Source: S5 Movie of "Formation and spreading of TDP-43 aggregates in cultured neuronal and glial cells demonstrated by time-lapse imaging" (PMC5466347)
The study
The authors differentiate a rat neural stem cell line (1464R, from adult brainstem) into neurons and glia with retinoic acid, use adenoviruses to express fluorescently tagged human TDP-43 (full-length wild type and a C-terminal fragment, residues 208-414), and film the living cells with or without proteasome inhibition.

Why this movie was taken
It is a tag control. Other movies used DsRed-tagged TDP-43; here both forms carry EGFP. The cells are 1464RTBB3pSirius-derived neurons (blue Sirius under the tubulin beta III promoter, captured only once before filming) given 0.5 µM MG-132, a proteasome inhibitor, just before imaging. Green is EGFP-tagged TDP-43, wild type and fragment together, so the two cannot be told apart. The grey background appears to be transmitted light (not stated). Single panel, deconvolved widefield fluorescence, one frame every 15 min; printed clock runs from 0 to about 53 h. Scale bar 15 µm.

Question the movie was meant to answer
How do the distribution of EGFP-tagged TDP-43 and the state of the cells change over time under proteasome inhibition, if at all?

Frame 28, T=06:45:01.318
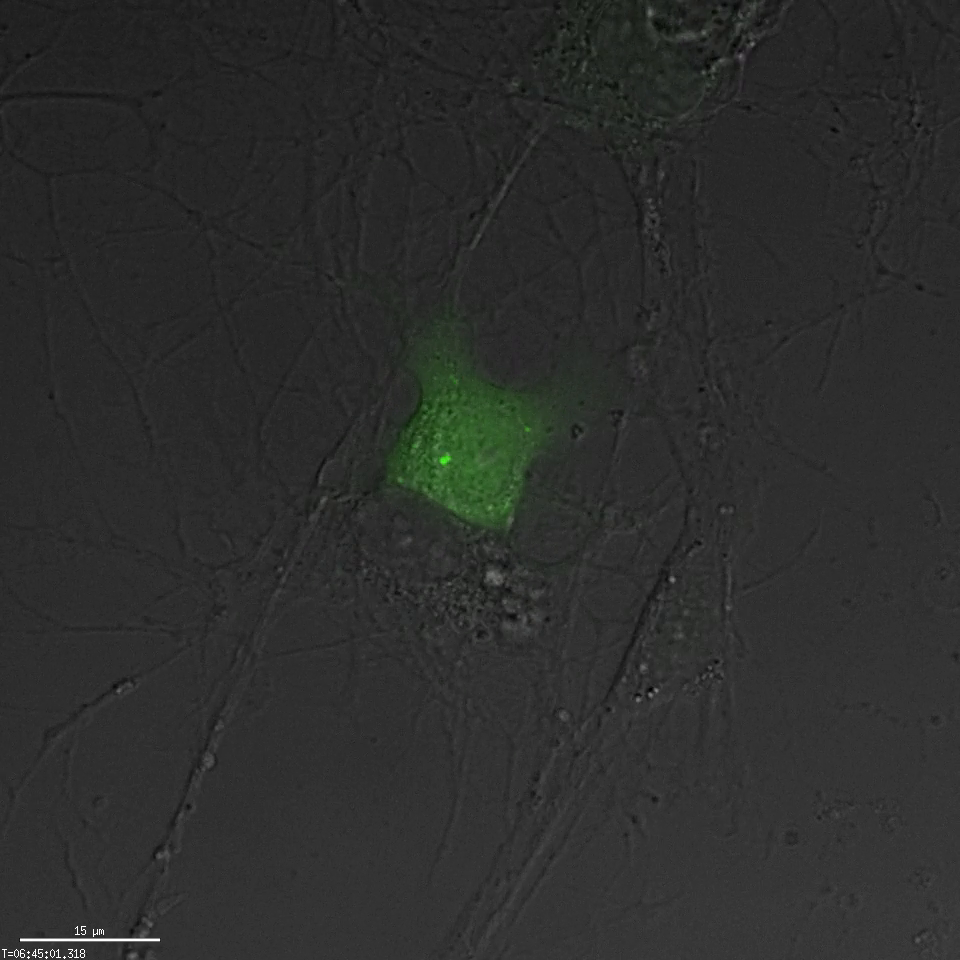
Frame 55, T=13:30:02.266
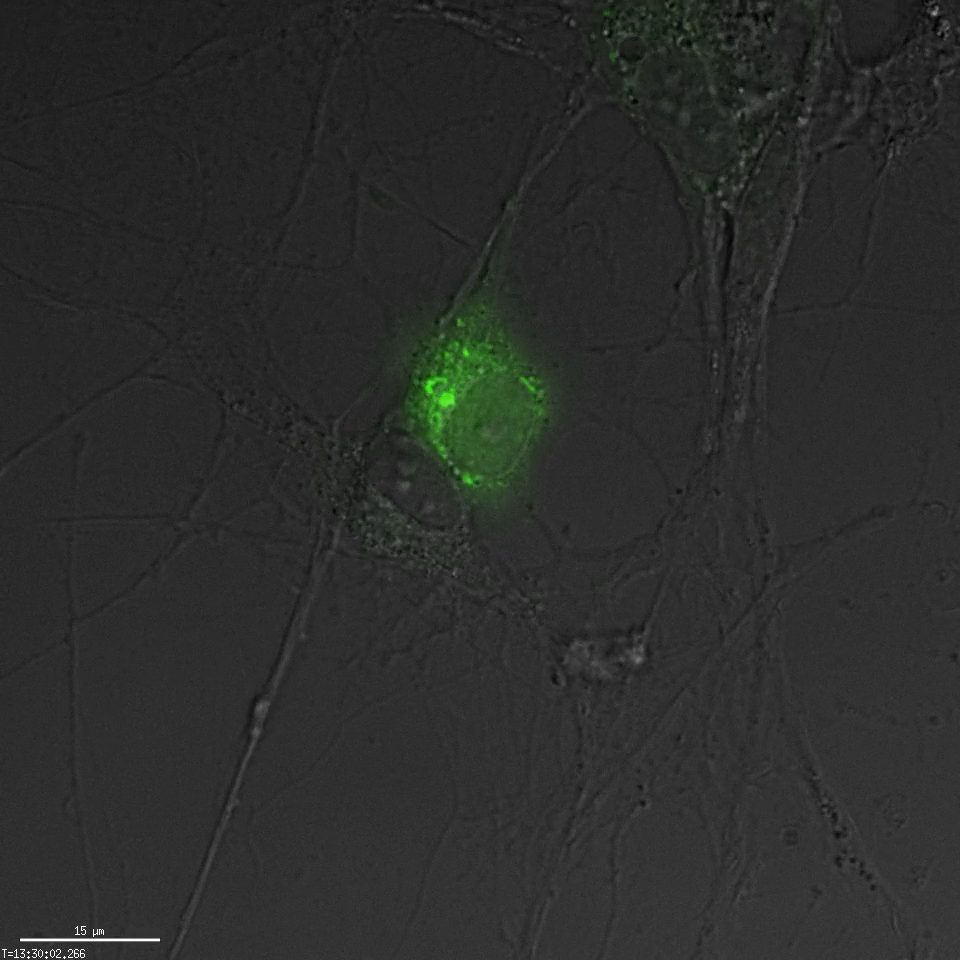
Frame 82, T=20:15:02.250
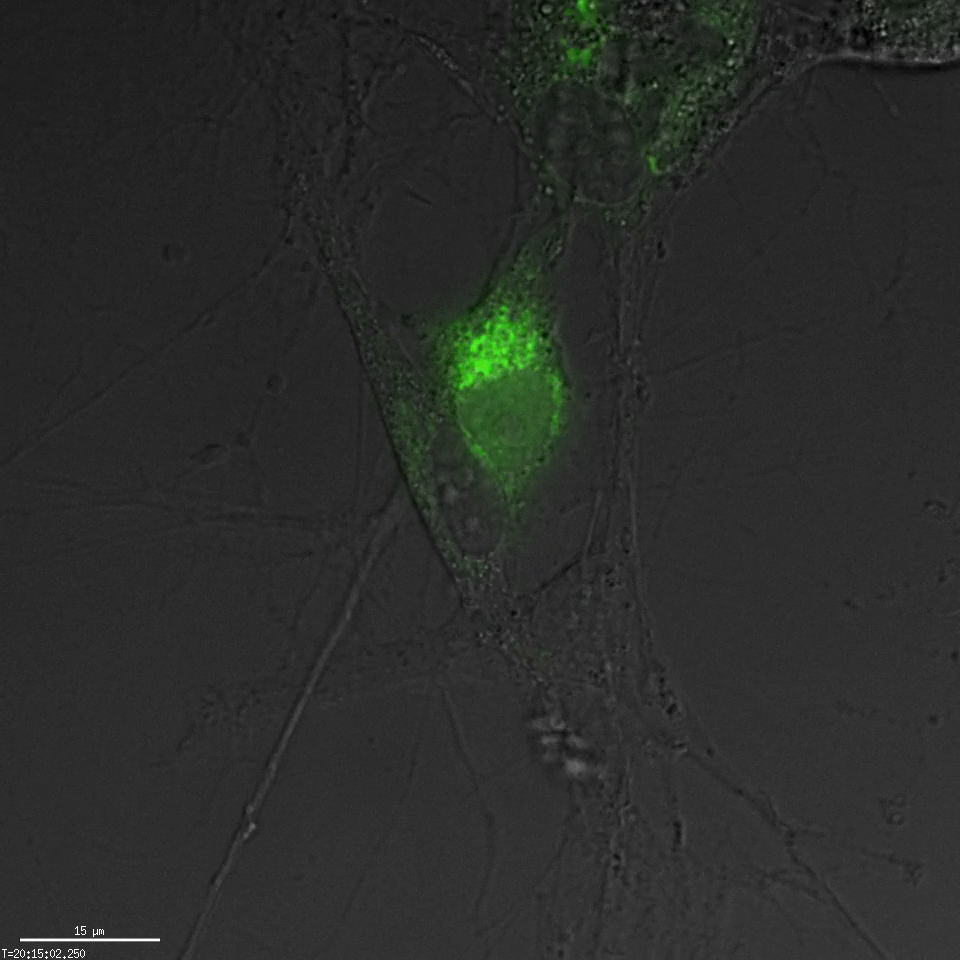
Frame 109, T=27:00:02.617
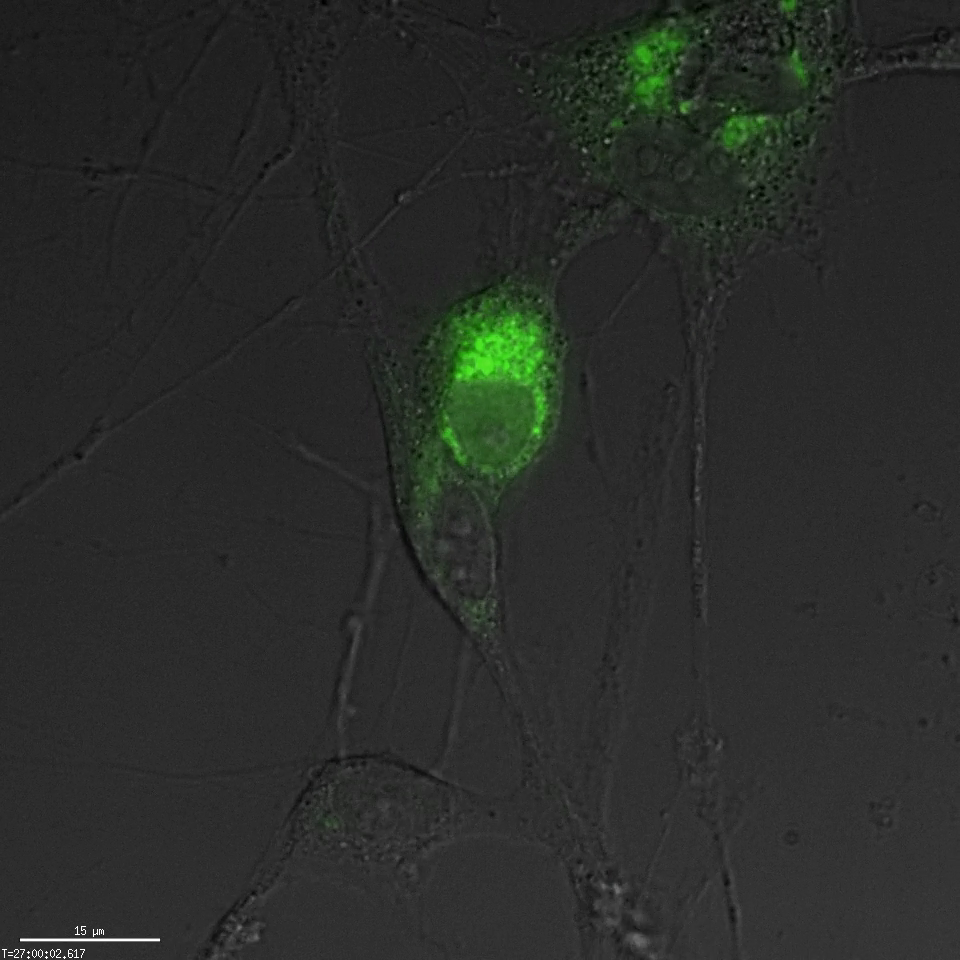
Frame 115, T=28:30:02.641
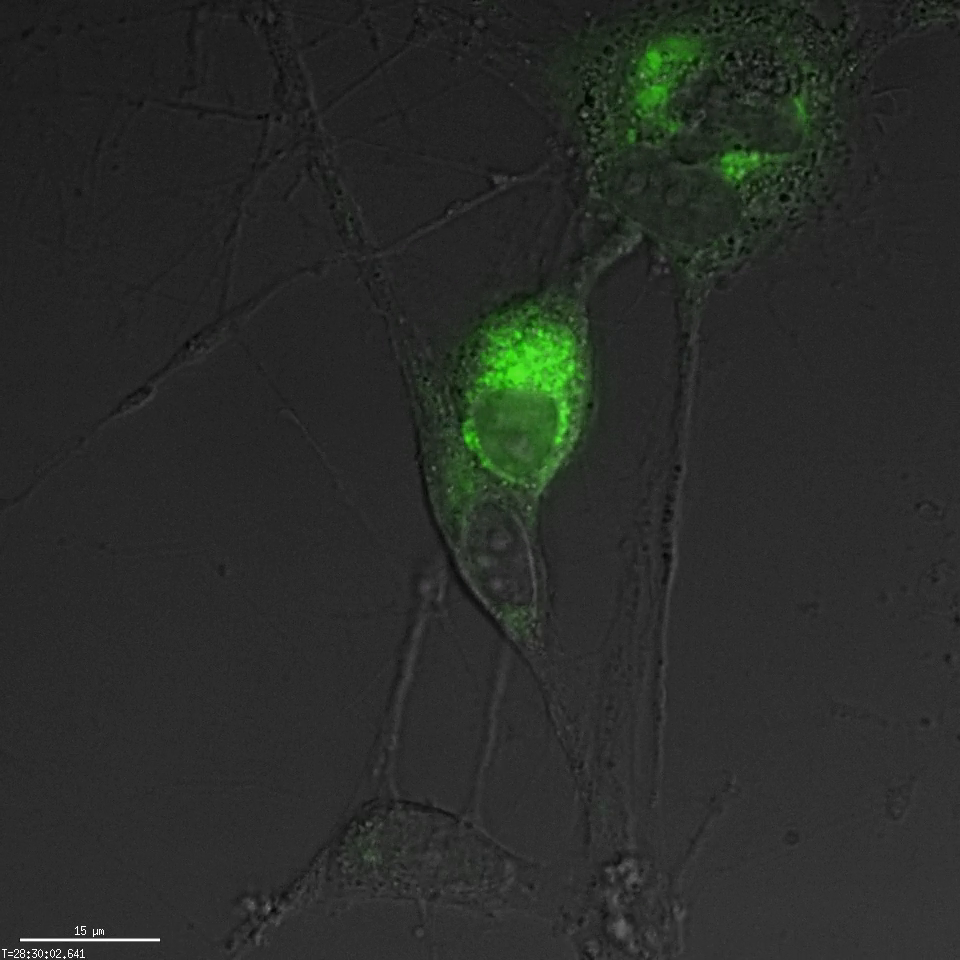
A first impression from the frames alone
Nuclear TDP-43 stays near a ceiling while nearly all further accumulation goes into cytoplasmic condensate. Seen: nuclear label levels off by about 2 h, before the first inclusion. It dips modestly while foci multiply (to 13.5 h), then changes little while total EGFP and cap area keep rising. Known: a phase-separating or aggregating protein can hold its soluble pool near a threshold, so extra protein enters the dense phase. Inference: the condensate may buffer soluble TDP-43, so the nuclear dip would be re-equilibration with a new sink and not progressive nuclear depletion. Alternatives are two separately located proteins (nuclear full-length, cytoplasmic fragment), limited import, or out-of-focus cap light propping up the nuclear reading.

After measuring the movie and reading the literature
Nuclear TDP-43 plateau is temporary and mostly absent elsewhere
In one treated neuron the green TDP-43 reading over the nucleus stays roughly level for about a day while bright clumps build up in the cytoplasm, but it later rises, and in three of four comparable cells in a sister movie it simply keeps rising, so a fixed ceiling is not supported.

The question is whether nuclear TDP-43 is held at a ceiling because the growing cytoplasmic condensate absorbs every extra molecule. What cannot be tested: glow in depth, cap-free cytoplasm, and which of the two EGFP proteins is where in this cell.

The observation is half right, in one cell. Nuclear green rises from 36 to 46 in the first hour, before any inclusion, and stays mostly at 41-51 until 27 h, while total signal from frame 9 grows 2.3-fold and about 80% of the gain is bright cytoplasmic material. Raw signal then climbs to 67 by 36 h. The half away from the cap falls from 54 to 33 by 22-24 h while the half beside it rises, as cap light would produce. A rough glow correction puts the centre at 29-37 for most of the middle period and mostly removes the late rise; that leaves a lower plateau possible here.

Other cells decide against a ceiling. In S2, where both forms carry DsRed, 1 of 4 cap-bearing cells has a flat phase (68-73 at 6-15 h) before rising to 116. The other three rise steadily: 29 to 69, 25 to 70 and 56 to 141. Levels at cap onset differ about twofold, and a cell without a cap reaches similar diffuse levels. These readings include glow, so they are upper estimates, but cells before their caps grow bright already differ.

Separate tags explain why one colour misleads. In S6 (one cell) full-length protein sits in the nucleus and the fragment forms the cap. Nuclear full-length signal rises from 68 to 155; the nucleus shrinks by a third, so content falls about 20% after the cap appears. The emptied nucleus at death still reads green at 27% of the cap. In S4 the nuclear fragment reading rises threefold by 15 h. In S2 Fig the fragment alone is diffuse through nucleus and cytoplasm until the inhibitor, when it clumps in the cytoplasm; full-length protein stays nuclear. The main cell's even start suggests its nucleus holds fragment too (inference), so real nuclear loss of fragment into the cap, partly hidden by glow, remains a live contributor. The dim nucleus in S2 Fig f fits that.

Buffering is not strictly excluded, but it fails to repeat, and theory predicts it fails in mixtures (PMC8289413). The source already shows the fragment/full-length split and plots no nuclear curve. Nuclear sequestration by aggregates is known (PMC10023653; PMC3013128). The finding is ordinary.

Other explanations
1. Soluble pool clamped by the condensate (about 5%). For: plateau with total up 2.3x here; flat phase in S2 cell A; flat glow-corrected centre. Against: levelling precedes the first inclusion; 3 of 4 S2 cells rise; onset levels vary about 2-fold; WT more than doubles in S6; S4 nuclear fragment reading rises 17 -> 53 (17 -> 37 by 9 h, before cap saturation); mixtures are not expected to clamp one component (PMC8289413).
2. Real nuclear loss into the cap, partly hidden by glow (about 35% as a contributor; not exclusive). For: far half falls 39%; corrected centre 46 -> 29-37; fixed-cell S2 Fig f shows a dim nucleus beside the cap, against a bright one in control panel c (one cell each, display scaling unknown); source text. If the nuclear fragment is what leaves, this fits S2 Fig b and e. Against: S6 nuclear WT concentration does not fall before collapse (1 of 1).
3. Limited import, or synthesis balanced by loss: fits the early plateau, untested.
4. Free EGFP by cleavage (PMC3013128 saw this): EGFP-WT alone being nuclear in S2 Fig a and d argues against it for WT; not tested for CTF.
5. Saturation or bleaching: saturation affects the cap; bleaching not excluded though total rises.

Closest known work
Nearest: PMC5466347 (source, opened): same cells, WT/CTF split shown; no nuclear curve.
PMC10023653 (opened): aggregation-prone TDP-43 sequesters endogenous nuclear TDP-43, concentration-dependent. Same: nuclear pool against assemblies. Differs: mutants, CRISPR mCherry tag, HEK293T; no such plateau in the passages read.
PMC3013128 (opened): C-terminal fragments co-aggregate full-length TDP-43 and reduce nuclear TDP-43; free EGFP confused the full-length signal. Differs: fixed cells, no time course in passages read.
PMC8289413 (opened): buffering holds for one component, fails for mixtures; simulation, not TDP-43.
PMC9171420 (opened): gel-like GFP-TDP-25 inclusions in neurons; no nuclear kinetics in passages read.
PMC10418808 (abstract only): nuclear TDP-43 against aggregate type in ALS autopsy.
Left as new: only a nuclear intensity curve for single cells, with no new mechanism.

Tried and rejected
Blur-kernel glow fit: rough guide only. Cap-free cytoplasm percentiles: floored by mask threshold. Main-movie collapse as a glow calibration: nuclear reading rose (55-58 to 75) as the cell contracted, no clean emptying; this also did not show release of a soluble pool. S4 nuclear EGFP-WT, 32 -> 43 -> 31 -> 74: confounded by DsRed spill, cap overlap and hand-placed centres; its mid-movie dip could be real loss. S2 nuclear discs are hand-placed, some near nucleoli (B, D), and glow cannot be removed, so rises are upper estimates.

